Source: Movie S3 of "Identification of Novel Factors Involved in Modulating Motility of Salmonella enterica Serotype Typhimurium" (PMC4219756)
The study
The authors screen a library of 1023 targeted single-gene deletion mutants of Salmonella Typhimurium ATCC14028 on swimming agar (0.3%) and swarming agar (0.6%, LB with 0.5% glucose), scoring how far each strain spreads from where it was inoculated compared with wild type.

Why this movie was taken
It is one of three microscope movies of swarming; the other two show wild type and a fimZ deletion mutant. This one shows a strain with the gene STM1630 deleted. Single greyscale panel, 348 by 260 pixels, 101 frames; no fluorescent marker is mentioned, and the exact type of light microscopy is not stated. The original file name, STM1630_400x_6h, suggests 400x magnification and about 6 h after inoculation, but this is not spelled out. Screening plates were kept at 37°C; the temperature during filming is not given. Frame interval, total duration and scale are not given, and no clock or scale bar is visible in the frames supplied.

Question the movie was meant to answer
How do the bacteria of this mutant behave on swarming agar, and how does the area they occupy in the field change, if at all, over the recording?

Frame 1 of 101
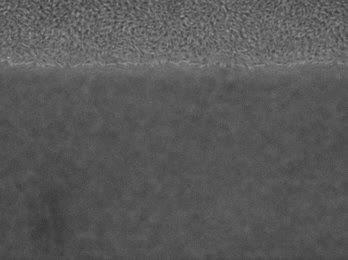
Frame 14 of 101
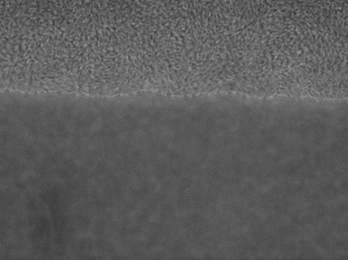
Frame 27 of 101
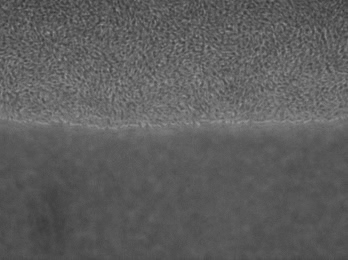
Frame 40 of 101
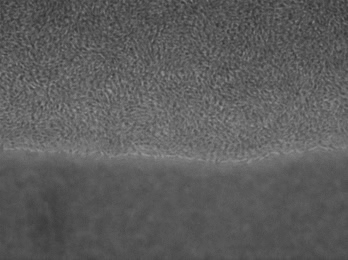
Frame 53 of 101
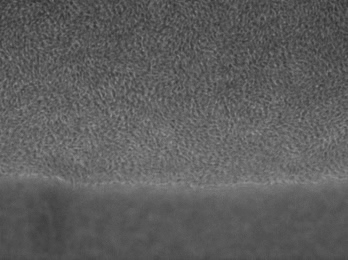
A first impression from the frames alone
The STM1630 mutant's front advances much faster per frame than those of wild type or fimZ, at a nearly constant rate. The frames show the swarm going from about a quarter of the field to essentially all of it, with nearly equal gains over equal numbers of frames. The notes on the companion movies put wild type at about one sixth of this advance per frame and the fimZ mutant at under one third. If the frame intervals match, loss of STM1630 speeds the front rather than merely being tolerated. Inference: the gene could normally restrain motility, wetting or surface hydration. The steady rate suggests a process at the rim sets the pace rather than a dwindling supply of cells from behind. Intervals, agar wetness and colony age are unknown, and each strain is shown once.

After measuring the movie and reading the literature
Mutant swarm looks fastest, as already reported
In one film each, the edge of the Salmonella swarm lacking STM1630 moves about five times further per frame than the wild type, but the film times are unknown, the paper already reports this mutant as a faster swarmer, and an independently rebuilt mutant showed no motility change.

What cannot be tested comes first. Each strain was filmed once, frame times are unknown, and there is no complemented strain, so real speed and gene-level cause cannot be settled from these films.

What is seen is clear. In 1 of 1 films, the edge of the swarm lacking STM1630 moves 2.28 pixels per frame, against 0.45 for wild type and 0.68 for fimZ. All 12 column bins agree within each film, and a detector based on cell movement gives 2.23, 0.38 and 0.67. The first reader's ratios hold: about five to six times wild type, over three times fimZ. Background shifts are a few pixels at most, so stage drift is a poor explanation.

The mutant's advance is steady: a line fits with R2 0.9995. The activity detector is noisier, with 10-frame slopes of 1.09 to 3.44. Wild type and fimZ are also nearly linear, and steady swarm expansion is known in other bacteria. Steadiness does not show that the rim sets the pace.

One measurement went against a simple reading. Cells reshuffle fully between frames, giving no clock, but the edge's fine shape keeps some memory. Every fifth wild-type frame reproduces the mutant's loss of memory almost exactly; fimZ does not fit when sampled every third frame. A longer frame interval for the mutant would produce the wild-type match. So would a truly faster front whose shape renews with distance. I have raised the probability of an interval difference to 0.3.

The source paper already makes the main claim. Its legend says the mutant swarms more than wild type, Table 2 gives 1.62 times the swarming and 1.72 times the swimming diameter, and surface flagellin is raised. I found no front speeds in the parts I read. The fold difference should not be taken literally: fimZ has a nominally larger plate ratio, yet is much slower here.

The proposal that STM1630 restrains motility, wetting or hydration is doubtful. The screen's mutants were not moved to a clean background. Deditius and colleagues rebuilt 24 of them, including STM1630 without its resistance cassette; only seven others had altered motility, and they suggest secondary mutations, cassette effects or wetness. Their conditions differed, and I could read their text but not view their figure.

The observation is real and already reported, a steady front is ordinary, and the cause is untested. Time-stamped replicate fronts of the original, rebuilt and complemented strains on one batch of plates would decide.

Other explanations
(1) Different frame intervals, about 0.3 as the main cause. For: no clock; taking every 5th wild-type frame reproduces the mutant's edge-shape memory almost exactly (lags 1-4: WT 0.54-0.55, 0.20-0.24, -0.04 to -0.07, -0.16 to -0.24; mutant 0.59, 0.22, -0.02, -0.14), as a faster-played copy would. fimZ taken every 3rd frame does not match (0.67-0.70, 0.41-0.46, 0.22-0.26, 0.09-0.12). Against: same frame count and 6 h file label suggest one protocol; an edge that renews with distance advanced gives the same match, so it does not decide. (2) Wetness, local flare or colony stage, about 0.35 as a major contributor. For: one front per strain; irregular swarms on Figure 4 plates; wetness named as a source of variation. Against: significant plate mean. (3) Secondary mutation or cassette effect, about 0.5 if the strain is truly fast. For: mutants not re-transduced; clean STM1630::FRT not among the 7 of 24 with altered motility. Against: their assay differed (9 h, 100% humidity). (4) STM1630 restrains motility, wetting or hydration, about 0.15. For: screen and flagellin data. Against: rival 3 evidence, no complementation; wetting and hydration not measured. (5) Steady rate means the rim sets the pace: not shown; WT and fimZ are also near linear and supply, fluid flow or growth could look linear over this distance. (6) Stage drift or focus, under 0.05.

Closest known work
PMC4219756 (opened, source): nearest; same strain, same claim of faster swarming. Left as new: only per-frame edge speeds and linearity, without units of time. PMC4534456 (opened; Deditius 2015): rebuilt 24 mutants from this screen, including STM1630::FRT and fimZ in ATCC14028s; neither is among the seven with altered motility; different construction and assay. Its text was read; its Figure 2 and Table S4 could not be viewed. PMC12632270 (opened; swashing): Salmonella surface spreading without flagellar propulsion, by fermentation-driven fluid flow; different mutants. PMC5296600 (opened): constant swarm speed in Bacillus subtilis. PMC2230681 (opened): constant swarm expansion in Myxococcus. The last two show that steady fronts are ordinary. Searches in checks showed no other paper on STM1630 and motility.

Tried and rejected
Cell texture as a clock: uncorrelated between frames in 3 of 3 movies. Edge-shape memory as a clock: matches WT played five times faster, but cannot separate interval from speed; my first reading that all three movies scale with distance is withdrawn because fimZ does not fit. Texture-threshold front: lagged as texture weakened and gave false slowing; dropped. Late slowing in STM1630: edge leaving the field. Stage drift: too small. Brief low-activity frame pairs near 22-23 (STM1630) and 34-35 (WT), and a correlated first pair in fimZ, hint at uneven intervals but do not alter slopes.

